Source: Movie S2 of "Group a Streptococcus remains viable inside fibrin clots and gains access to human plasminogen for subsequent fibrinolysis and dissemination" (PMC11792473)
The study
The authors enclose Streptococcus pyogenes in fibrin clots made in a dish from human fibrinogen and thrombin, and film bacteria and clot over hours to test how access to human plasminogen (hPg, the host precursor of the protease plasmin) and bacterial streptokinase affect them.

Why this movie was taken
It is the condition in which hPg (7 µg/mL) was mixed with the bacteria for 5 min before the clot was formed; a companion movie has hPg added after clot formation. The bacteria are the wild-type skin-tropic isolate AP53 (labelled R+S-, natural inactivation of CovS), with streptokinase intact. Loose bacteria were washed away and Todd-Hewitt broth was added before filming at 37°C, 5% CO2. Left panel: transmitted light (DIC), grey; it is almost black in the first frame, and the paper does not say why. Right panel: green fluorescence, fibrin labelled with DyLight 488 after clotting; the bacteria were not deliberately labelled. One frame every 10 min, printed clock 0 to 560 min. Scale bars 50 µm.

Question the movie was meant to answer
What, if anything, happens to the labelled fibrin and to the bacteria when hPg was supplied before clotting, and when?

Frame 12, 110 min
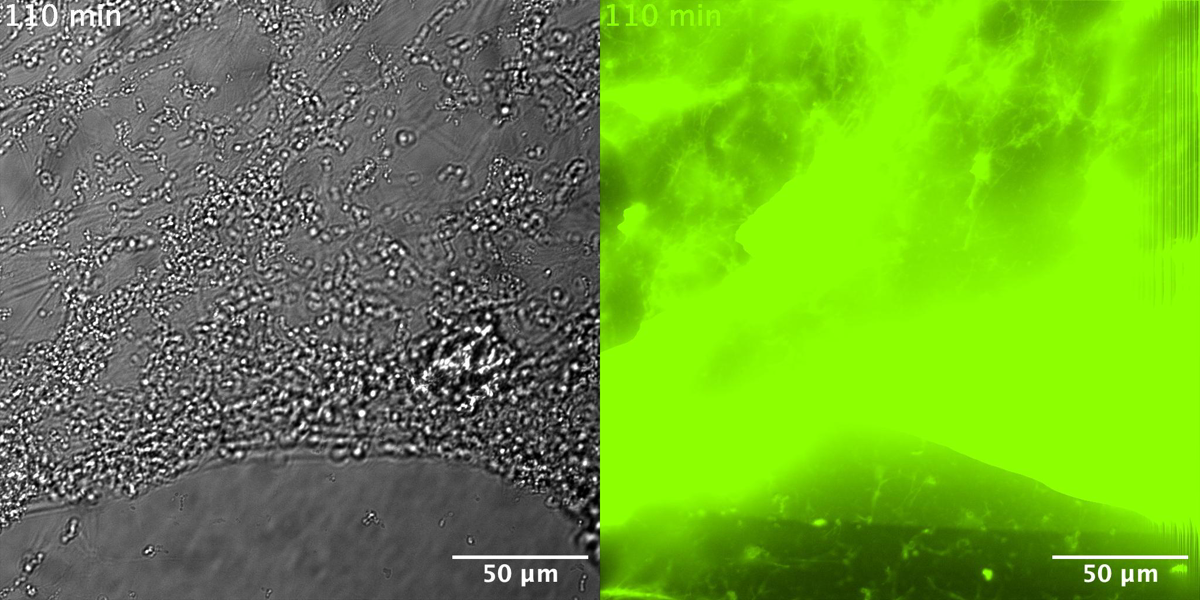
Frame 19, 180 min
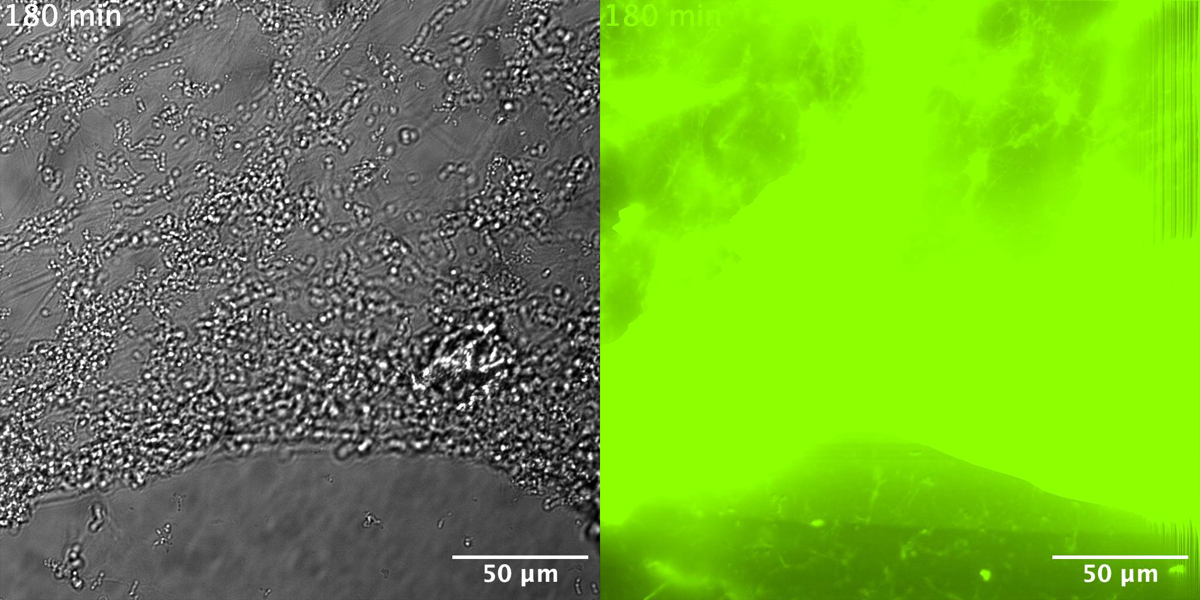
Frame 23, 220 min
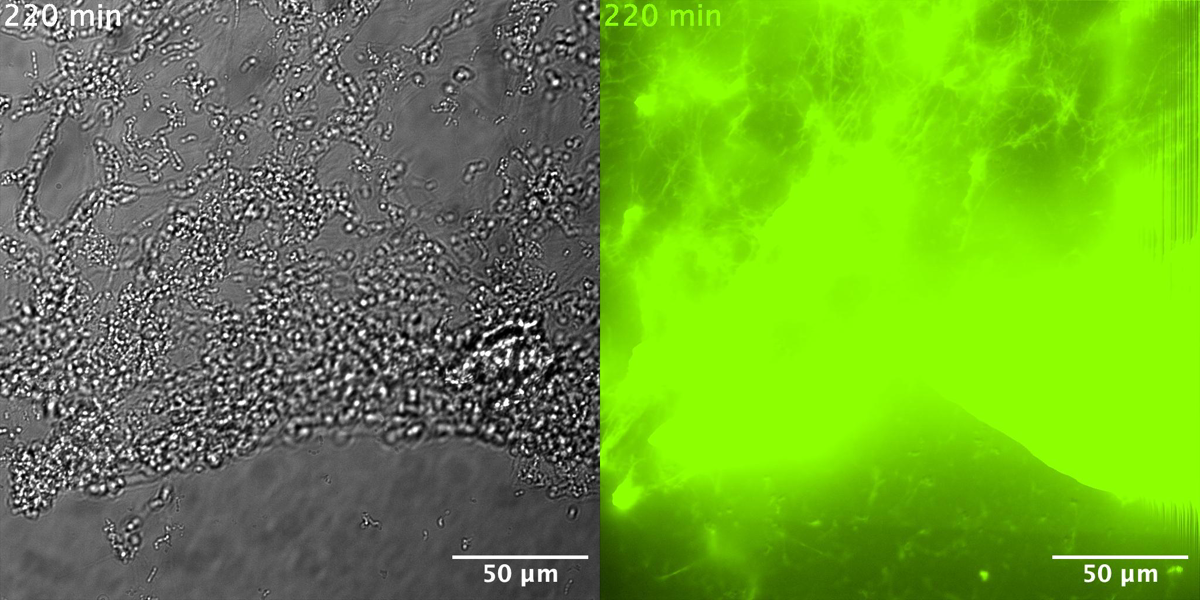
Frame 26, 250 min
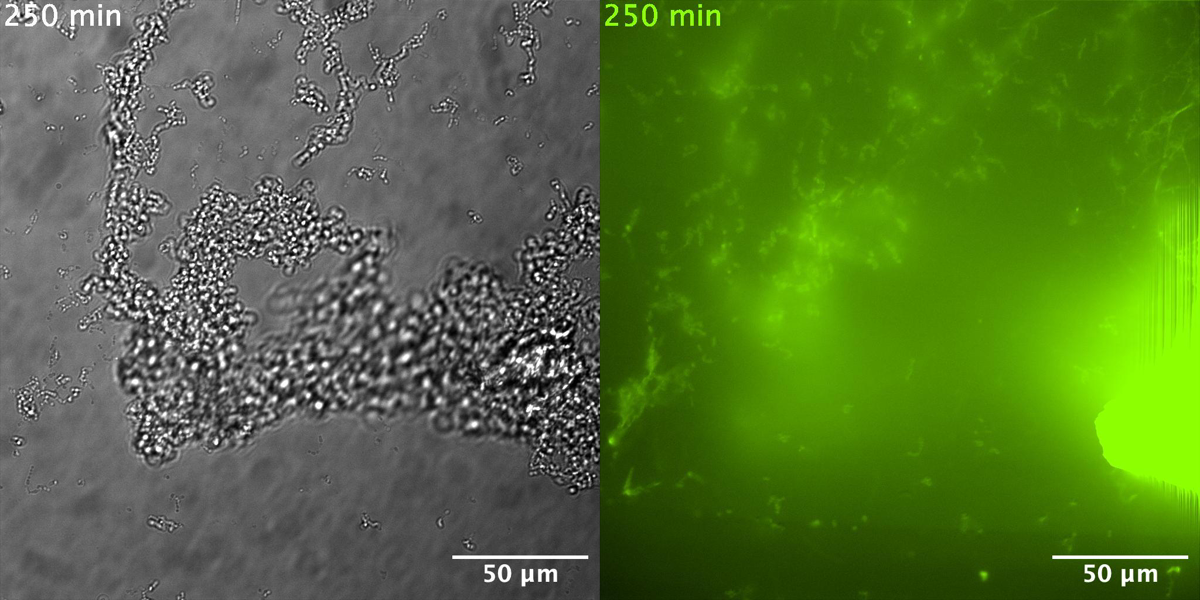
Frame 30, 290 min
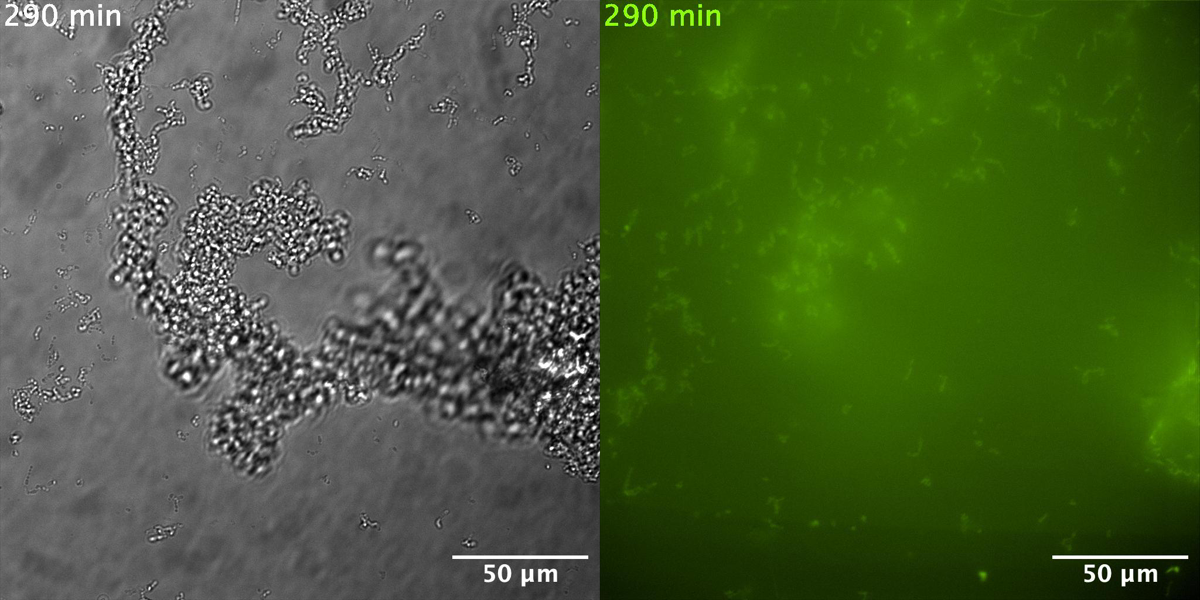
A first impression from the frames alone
Motion precedes fibrin loss and stops when fibrin is gone, as if stored tension gathers the bacteria. Frames: sliding starts at about 170 min, before thinning. By 220 min the free end has moved about 27 µm and the refractile clump about 15 µm, so the clot shortens as well as translates. Movement nearly ends by 270-290 min as the last dense fibrin fades. Established: fibrin fibres can form under strain that cutting releases, and there are no platelets here to contract the clot. Inference: plasmin releases pre-stress, so a lysing clot concentrates non-motile bacteria and does not scatter them. Pull from clot outside the field is an alternative for part of the motion.

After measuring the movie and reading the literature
A dissolving clot shortens, carrying bacteria along
In one movie, a fibrin clot being dissolved by streptococci slid sideways and shortened over about an hour, heaping up the bacteria stuck in it; a second movie showed the fibrin pulling back but no heap, and what force did this was not tested.

What cannot be tested here comes first. Nobody cut or unloaded the clot, no plasmin-only clot with beads was filmed, and the clot extends beyond the view. So the force is inferred, and the counts are small: bacteria were heaped in 1 of 2 lysing dish movies.

In the main movie, the clot starts to slide at 160-180 min over a still dish. By 220 min its left border has moved about 32 µm and the refractile clump about 13 µm. Some 200 tracked patches give a true compressive gradient: 14% area loss at 220 min and 17% at 230. Most patches keep their fine detail to 220 min, so drift and tilt do not explain it. Motion is almost over by 290 min. After 240 min the tracking fails.

Whether motion precedes fibrin loss is unsettled. In 6 of 6 unsaturated regions the bulk signal dims only after motion has begun, which favours the first reader. Yet half the panel is clipped, rising haze can hide thinning, and fine labelled spots on the glass fade earlier, by 17-75% depending on the measure. Those spots may not be fibrin, and bleaching remains possible. The clump is not the gathering point: it moves as its position predicts, and the still point lies off screen.

In S1 the sheet tip moves about 110 px by 330 min, more than a landmark deeper in the sheet, while a dark spot stays still. That agrees with shortening, but correlations are moderate, two DIC trackers missed the motion, and narrowing could be erosion. Movement ends there with a fibrin band still present to 540 min, and bacteria settle scattered. Both speak against the first reader's general claims. Two of two non-lysing fields show no strain, although ΔSK was filmed only from 420 min and its fibrin is already in thick strands.

The leading account, at about one half, is that lysis frees anchors and remaining tension shortens the sheet. Traction from unseen clot, and settling or currents after detachment, remain possible.

Single fibrin fibres are known to form pre-strained and to lose tension to plasmin. A 2020 paper whose title names tension-driven network clearance could not be opened. The source text I read gives times and not motion, while its Fig. 1 displays the altered shapes. What is left as new is one measured shortening field with bacteria carried along.

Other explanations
1. Pull from clot outside the field, 0.2 as sole cause. For: still point lies off screen. Nothing here decides against it.
2. Detachment followed by settling, currents or buoyancy, 0.2. For: the mass leaves focus at 250-270 min; bacteria settle in S1. Against: smooth compressive gradient with most patches in focus to 220 min.
3. Tilt of the sheet foreshortening it: <0.05 before 220 min, open after 240 min.
4. Edge erosion without contraction: not excluded for S1 narrowing; in S2 excluded as the whole cause, because tracked patches inside the clot converge.
5. Stage drift <0.02; bacterial growth pushing <0.02, as the field compresses.
For the early spot fading: bleaching, non-fibrin label and selection of bright pixels all remain. For the haze: released label, glare or brightening of the bulk clot remain.

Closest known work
Nearest opened: PMC4340865 (passages). Same: fibrin forms pre-strained and plasmin releases the tension. Differs: single suspended fibres, no bacteria, no sheet; 64% cut, 29% elongate (it does not report sheets shortening in the passages read). Left as new: a tracked shortening field in a bacteria-laden clot, one movie.
PMC5467299 (passages): review, tension forms on polymerization and is lost in lysis.
PMC11703044 (passages): says tension helps pull fibres apart, and cites Cone et al. 2020 (PMC7160043), 'Inherent fibrin fiber tension propels mechanisms of network clearance during fibrinolysis'. By title this may already cover the mechanism; it could not be opened.
PMC8230121 (passages): same laboratory and strain, live imaging of clot dissolution; the retraction in its abstract is of keratinocytes.
PMC10830469 (one passage): internal lysis by pore expansion.
PMC5038080 (abstract only): streptococci escape clots by activating plasminogen.

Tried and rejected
Whole-frame registration gives translation but not strain. Single-patch tracks at edgeM, top and R2 jumped to static features, so robust fits were used. Control tracking gave no output, then failed on an argument, then ran; S5 shows uniform drift (-22.6,+13 px) without strain. My earlier statement that fibrin loss at the glass precedes motion is withdrawn: its three measures give 75%, 24% and 17%, spot identity is unknown, and the bulk dims after onset in 6 of 6 unsaturated regions. S1 band-signal rise was not used because background falls at the same time. No calls remain to open Fig. 2 or rerun S1 tracking.

